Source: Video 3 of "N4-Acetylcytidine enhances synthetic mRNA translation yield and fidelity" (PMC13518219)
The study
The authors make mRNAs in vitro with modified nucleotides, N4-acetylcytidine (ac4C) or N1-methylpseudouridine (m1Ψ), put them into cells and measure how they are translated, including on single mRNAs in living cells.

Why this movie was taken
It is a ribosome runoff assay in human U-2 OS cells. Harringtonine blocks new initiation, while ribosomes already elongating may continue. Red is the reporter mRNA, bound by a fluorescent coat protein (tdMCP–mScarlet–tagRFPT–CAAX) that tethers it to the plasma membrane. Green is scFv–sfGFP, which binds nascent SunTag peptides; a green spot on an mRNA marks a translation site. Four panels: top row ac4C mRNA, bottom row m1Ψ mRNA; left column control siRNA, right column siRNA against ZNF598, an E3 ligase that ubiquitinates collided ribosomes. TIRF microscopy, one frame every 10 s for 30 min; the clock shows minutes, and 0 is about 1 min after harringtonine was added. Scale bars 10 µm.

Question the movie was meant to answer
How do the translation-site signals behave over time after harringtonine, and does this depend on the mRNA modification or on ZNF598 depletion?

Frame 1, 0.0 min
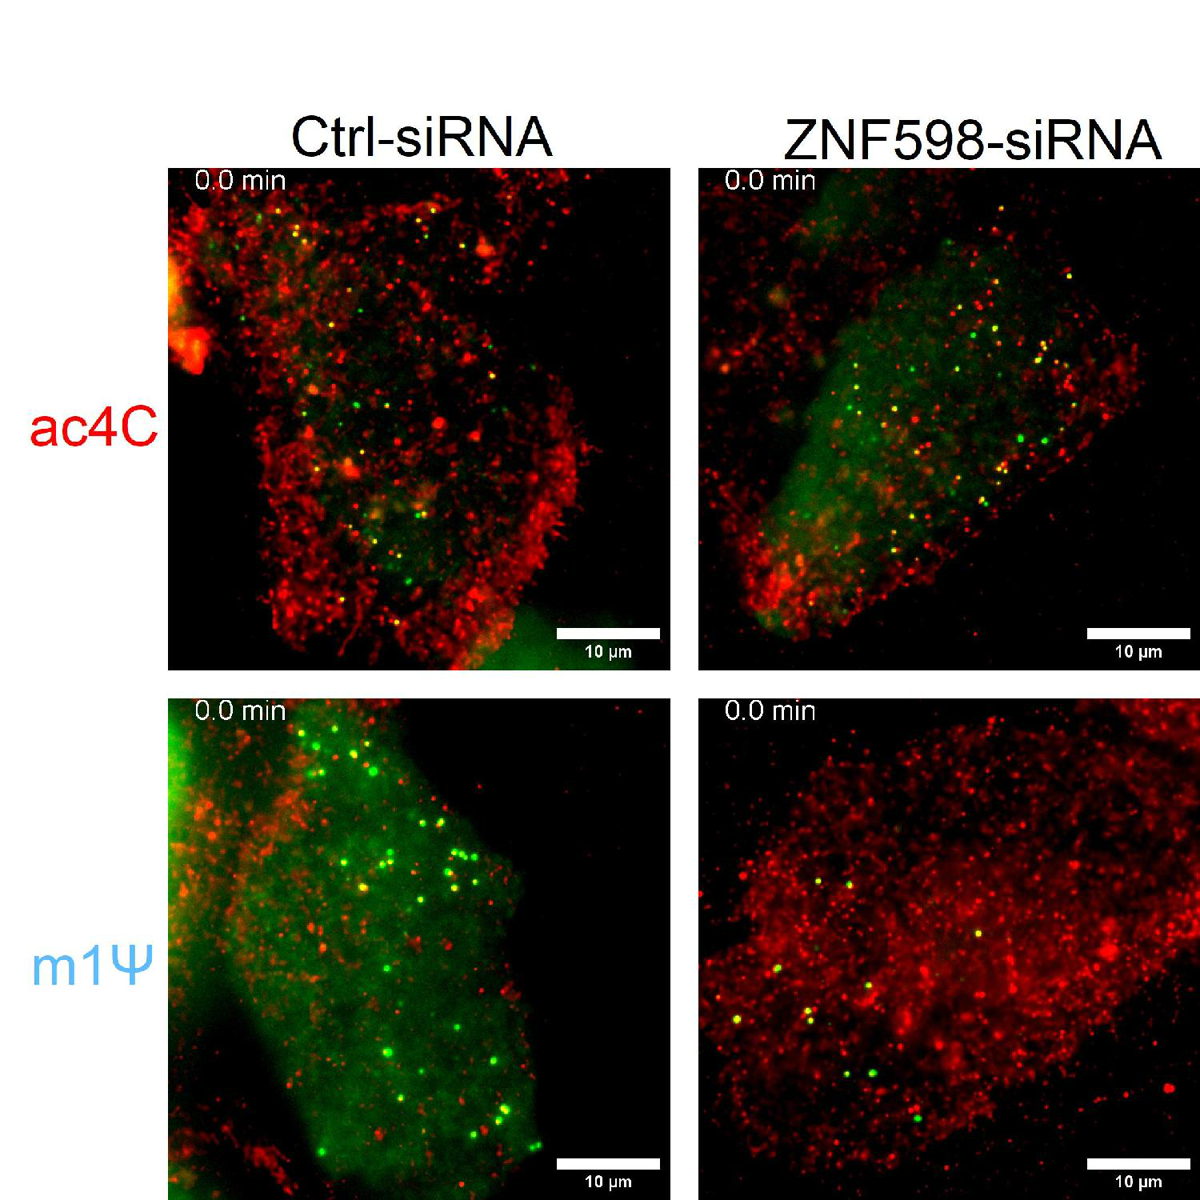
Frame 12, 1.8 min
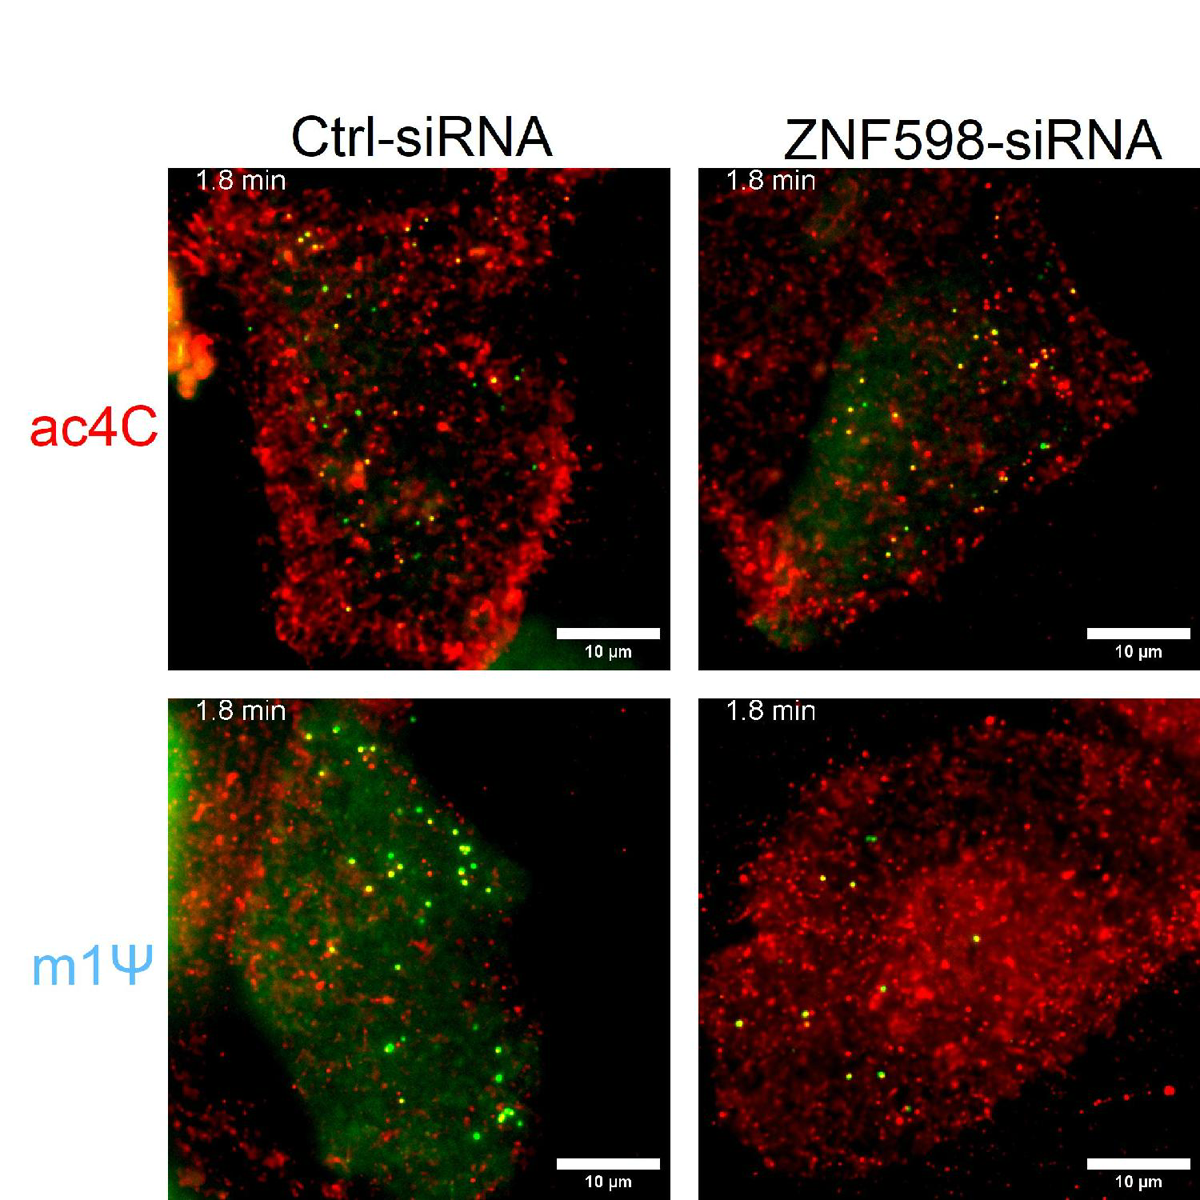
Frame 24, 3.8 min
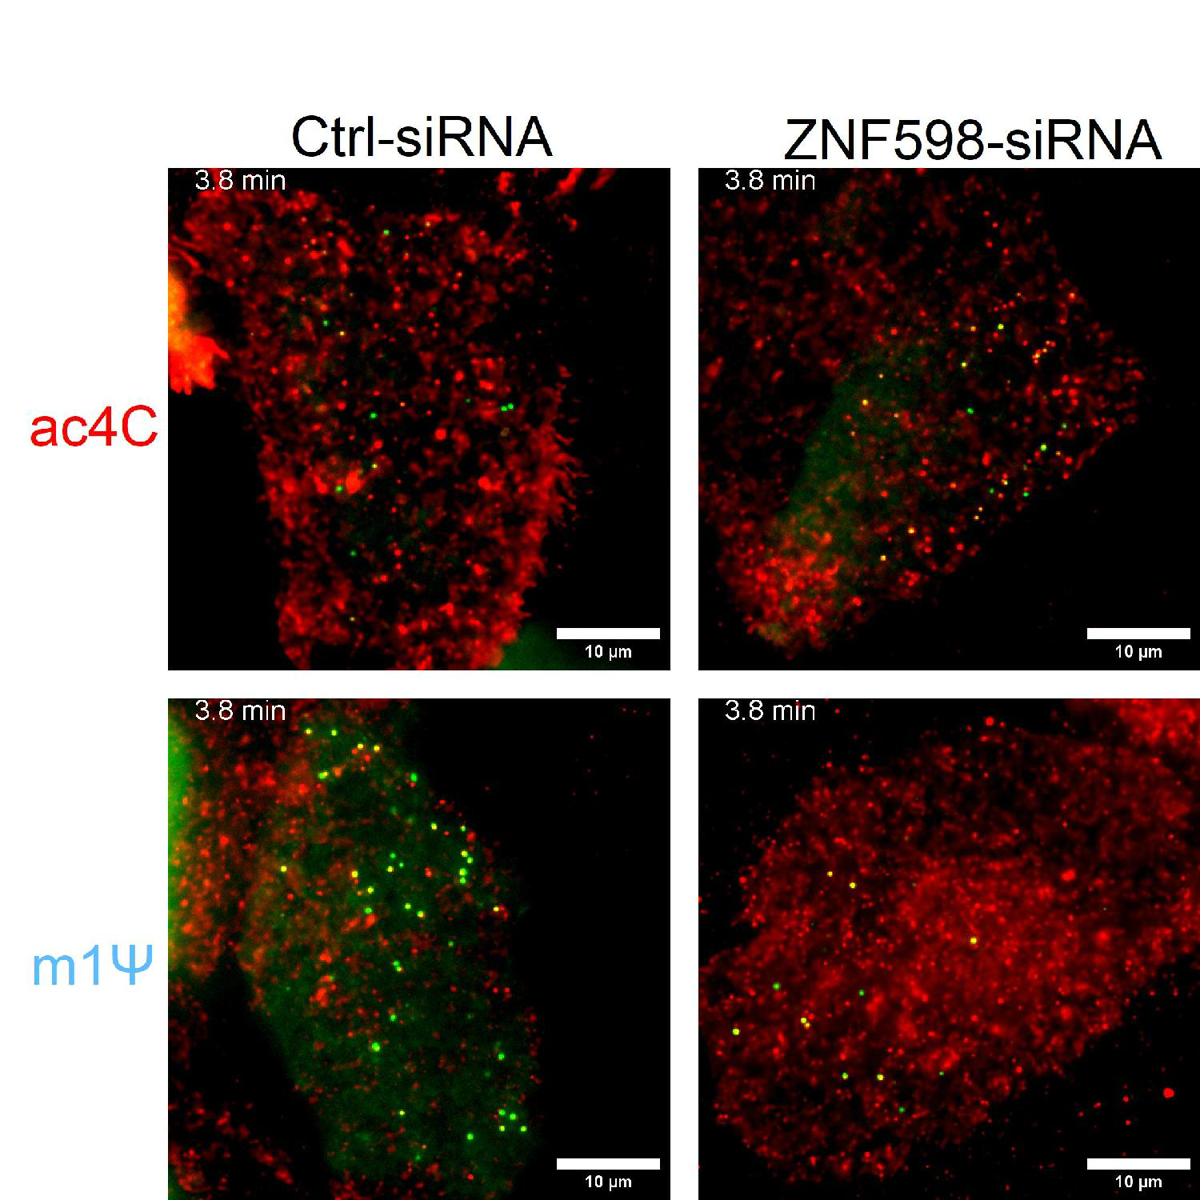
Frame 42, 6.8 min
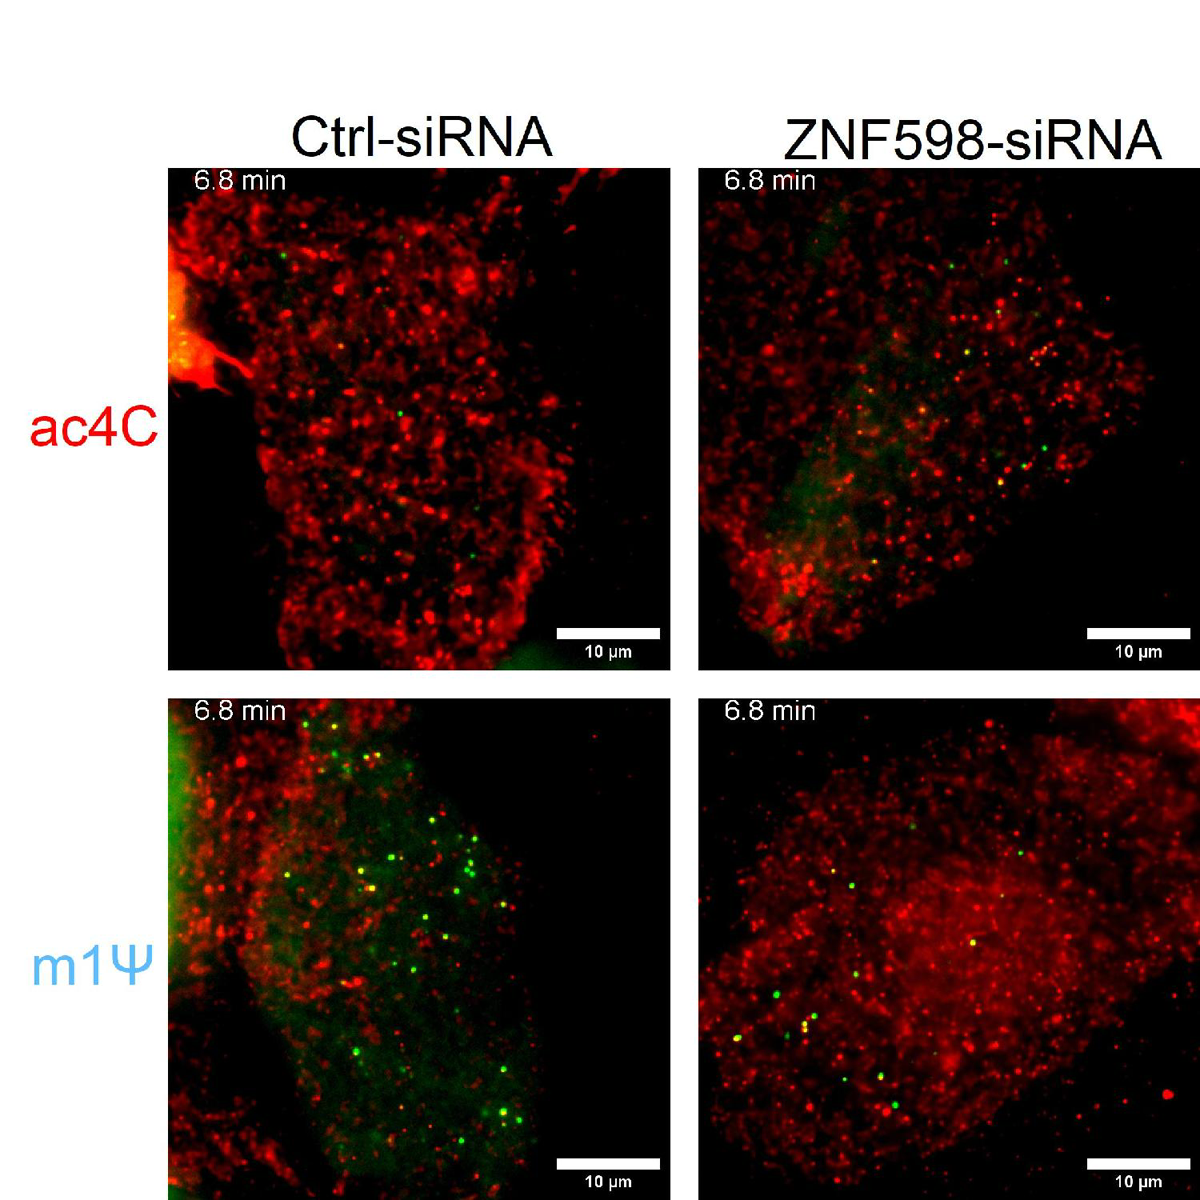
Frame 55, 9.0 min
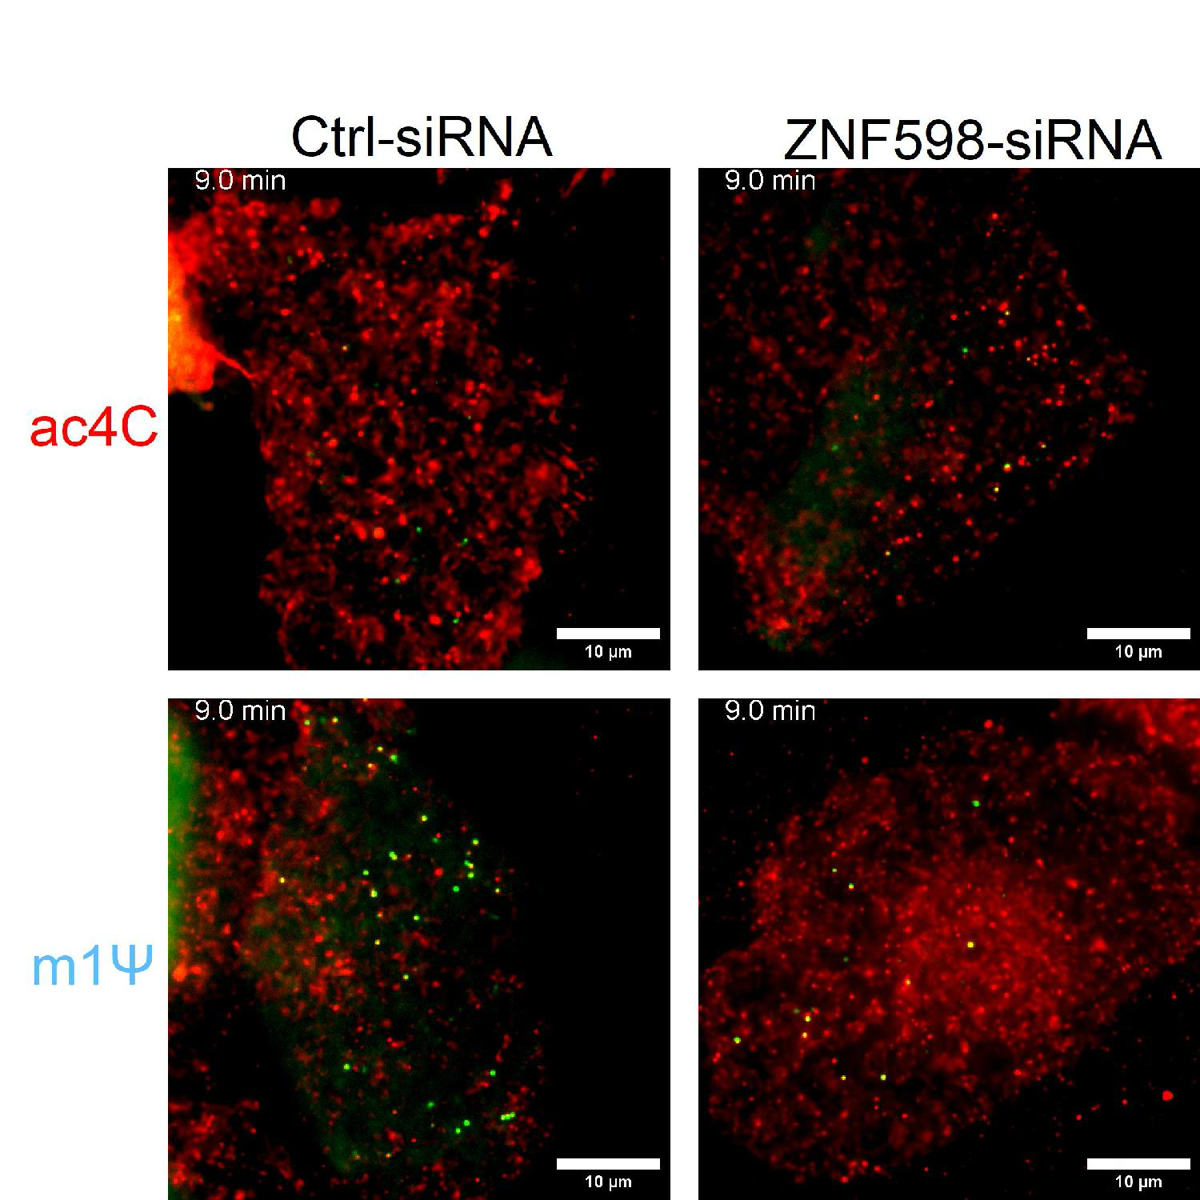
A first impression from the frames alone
Bound scFv signal holds while the diffuse scFv pool falls to about a third. The frames show this cell losing most of its diffuse scFv haze by about 7 min, while about fifty sites stay marked and those that can be followed are no dimmer. Simple bleaching predicts the opposite. Molecules fixed in the TIRF field are lit continuously, whereas free scFv exchanges with the unlit cytoplasm. Released SunTag protein should also keep the pool up, not lower it. Possible explanations (inference): sites keep renewing bound scFv from the unlit pool; slow m1Ψ ribosomes keep exposing epitopes and offset bleaching; the basal cytoplasm in the evanescent field becomes thinner; or scFv is drawn away by mature SunTag proteins. Clipping of the brightest sites could hide dimming. The answer decides whether spot intensity can be read as number of nascent chains.

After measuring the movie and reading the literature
Glowing translation sites dim too, hidden by clipping
In one cell the bright translation spots looked steady while the haze around them faded, but 16 of 18 spots that could be followed lost light over seven minutes, and the movie's display limits hide part of that loss and may exaggerate the fading of the haze.

Ribosomes carrying SunTag peptides collect green scFv. The first reader saw, in one m1Ψ control cell, the diffuse scFv haze fall to a third while membrane-held sites did not dim, and asked whether sites renew their scFv.

What cannot be tested comes first: the movie gives no camera offset, and there is no bleaching or arrested-ribosome control. The true loss of haze is therefore unknown.

What is seen: displayed haze falls from about 60 to 20 grey levels by 6.8 min and site number holds near 40 per frame. But 72% of sites are saturated at the start. Fits that ignore saturated pixels give a median fall in total light to 0.64. Followed individually, 16 of 18 sites are dimmer, median 0.73. Simulated saturated spots show that these fits underestimate bright sites by up to 24%, so the dimming is if anything understated.

Against this reading, fitted peak height does not fall (12 of 18 not below the start); sites become narrower instead, 18 of 18. Clipping distorts peak height most, but the narrowing exceeds what clipping produced in simulation, so a focus or membrane-contact change probably contributes. Red membrane signal rising as green haze falls agrees with that; red fine-detail contrast does not rise.

Sites still appear to lose less than the haze. A hidden black level of 40 grey levels would remove the difference, but it was chosen to do so; a single-exponential fit prefers 1-10 levels and leaves a real gap. The gap is unresolved, not disproved.

Within the movie, the m1Ψ/ZNF598-siRNA cell has almost no visible haze, yet 8 of 8 tracked sites dim to the same 0.73, and the ac4C/ZNF598-siRNA cell loses displayed haze equally (0.29) with sites at 0.42. Site dimming thus does not follow displayed haze, in one cell per condition. In Video 1, m1Ψ sites fall to 0.84, 8 of 13 dimmer and 5 not, still heavily saturated; its haze is too dark to test. Video 2 is a 4 min crop.

The argument that released protein should sustain the pool is weakened by the reporter's degron and added auxin.

The paper does not discuss free scFv. It scores runoff at 10% of starting intensity, and I found no bleaching correction. Figure 4 could be checked only through its legend and text. Bleaching of arrested SunTag sites is already known and corrected elsewhere.

Verdict: real displayed haze loss and stable site number, but apparent steadiness of the sites is mainly a display artefact. Mechanism is untested. Low score; raw images would settle it.

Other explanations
1. Focus, TIRF depth or cell-shape change removes deep haze while sharpening membrane spots. About 45% likely to contribute, 20% as main cause. For: 18 of 18 tracked m1Ψ control sites narrow (0.80), more than clipping produced in simulation; red median in the upper box rises 8 -> 40 as green falls 62 -> 20; red patches spread inward. Against: red fine/coarse ratio does not rise (1.42 -> 1.28), and sites also narrow in the other two cells tested (8/8 and 10/10), including the one without haze. No membrane-distance marker, so not testable further.

2. Renewal of bound scFv from an unlit pool; under 10%. For: peak held. Against: integral falls in 16 of 18. No exchange measurement exists here.

3. Slow m1Ψ ribosomes expose epitopes or stay longer, so m1Ψ sites keep more light than ac4C; about 40%. For: 0.73 in both m1Ψ cells (n=18, 8) versus 0.42 (ac4C/ZNF598-siRNA, n=10) and 0.39 (ac4C control, n=2). In Video 1 the contrast is weak: 0.84 m1Ψ (n=13) versus 0.76 ac4C (n=8). The slower m1Ψ runoff is the authors' own result (13.7 versus 6.7 min). Does not explain diffuse loss.

4. scFv drawn off by, or destroyed with, mature SunTag protein; under 5%. For: OsTIR1 cells with 500 µM IAA degrade mature protein, which also removes the argument that released protein should sustain the pool. Against: initiation is blocked; scFv co-degradation is untested.

5. Diffuse scFv truly bleaches or is lost faster than bound; about 10%. Left neighbour in the same field keeps 0.80 of displayed haze at 6.8 min, but it is at the image edge, brighter and less sensitive to an offset. Needs raw data.

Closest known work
Nearest: PMC13090027 (opened in passages): SunTag runoff in HeLa; cycloheximide-arrested sites show a linear decay attributed to photobleaching that is regressed out, with a local background plane in spot fits. Same: bound SunTag signal dims with imaging, independent of runoff. Differs: actin-anchored mRNA, spinning disk, no bound-versus-diffuse comparison. Left as new: nothing established, only an untested possibility that diffuse scFv is lost faster.
PMC12436648 (opened in passages): CAAX-tethered SINAPs mRNAs in TIRF with harringtonine; warns that evanescent-field depth makes brightness heterogeneous. Differs: survival curves, no scFv pool.
PMC4889334 (opened in passages): original tethered SunTag assay; ribosome number from spot intensity. No bound-versus-diffuse loss in the passages read.
PMC6816579 (opened in passages): models runoff and FRAP; intensity tracking is susceptible to photobleaching and motion.
Searches found no paper reporting the divergence.

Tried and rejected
Displayed peak brightness: pinned at 255. Fitted free-width peak: flat, but simulation shows it is the quantity most distorted by clipping, so the integral was preferred; this is a judgement that goes against the reader. Population median: biased by appearance and loss, so repeated on tracks; linkage errors are possible in crowded areas, and only 8-18 m1Ψ sites span 42 frames. Late ac4C control detections (after about frame 76) come from the bright left-edge cell (sigma 4-6 px) and were dropped. Neighbour haze as bleaching standard: fit offset 231-273 units, implausible. Video 1 untracked median, 14145 -> 12684 (0.90), replaced by tracked 0.84. Positive control: tracked ac4C sites fall to 0.29 and 0.51 by frame 25, so the measure finds dimming where expected.

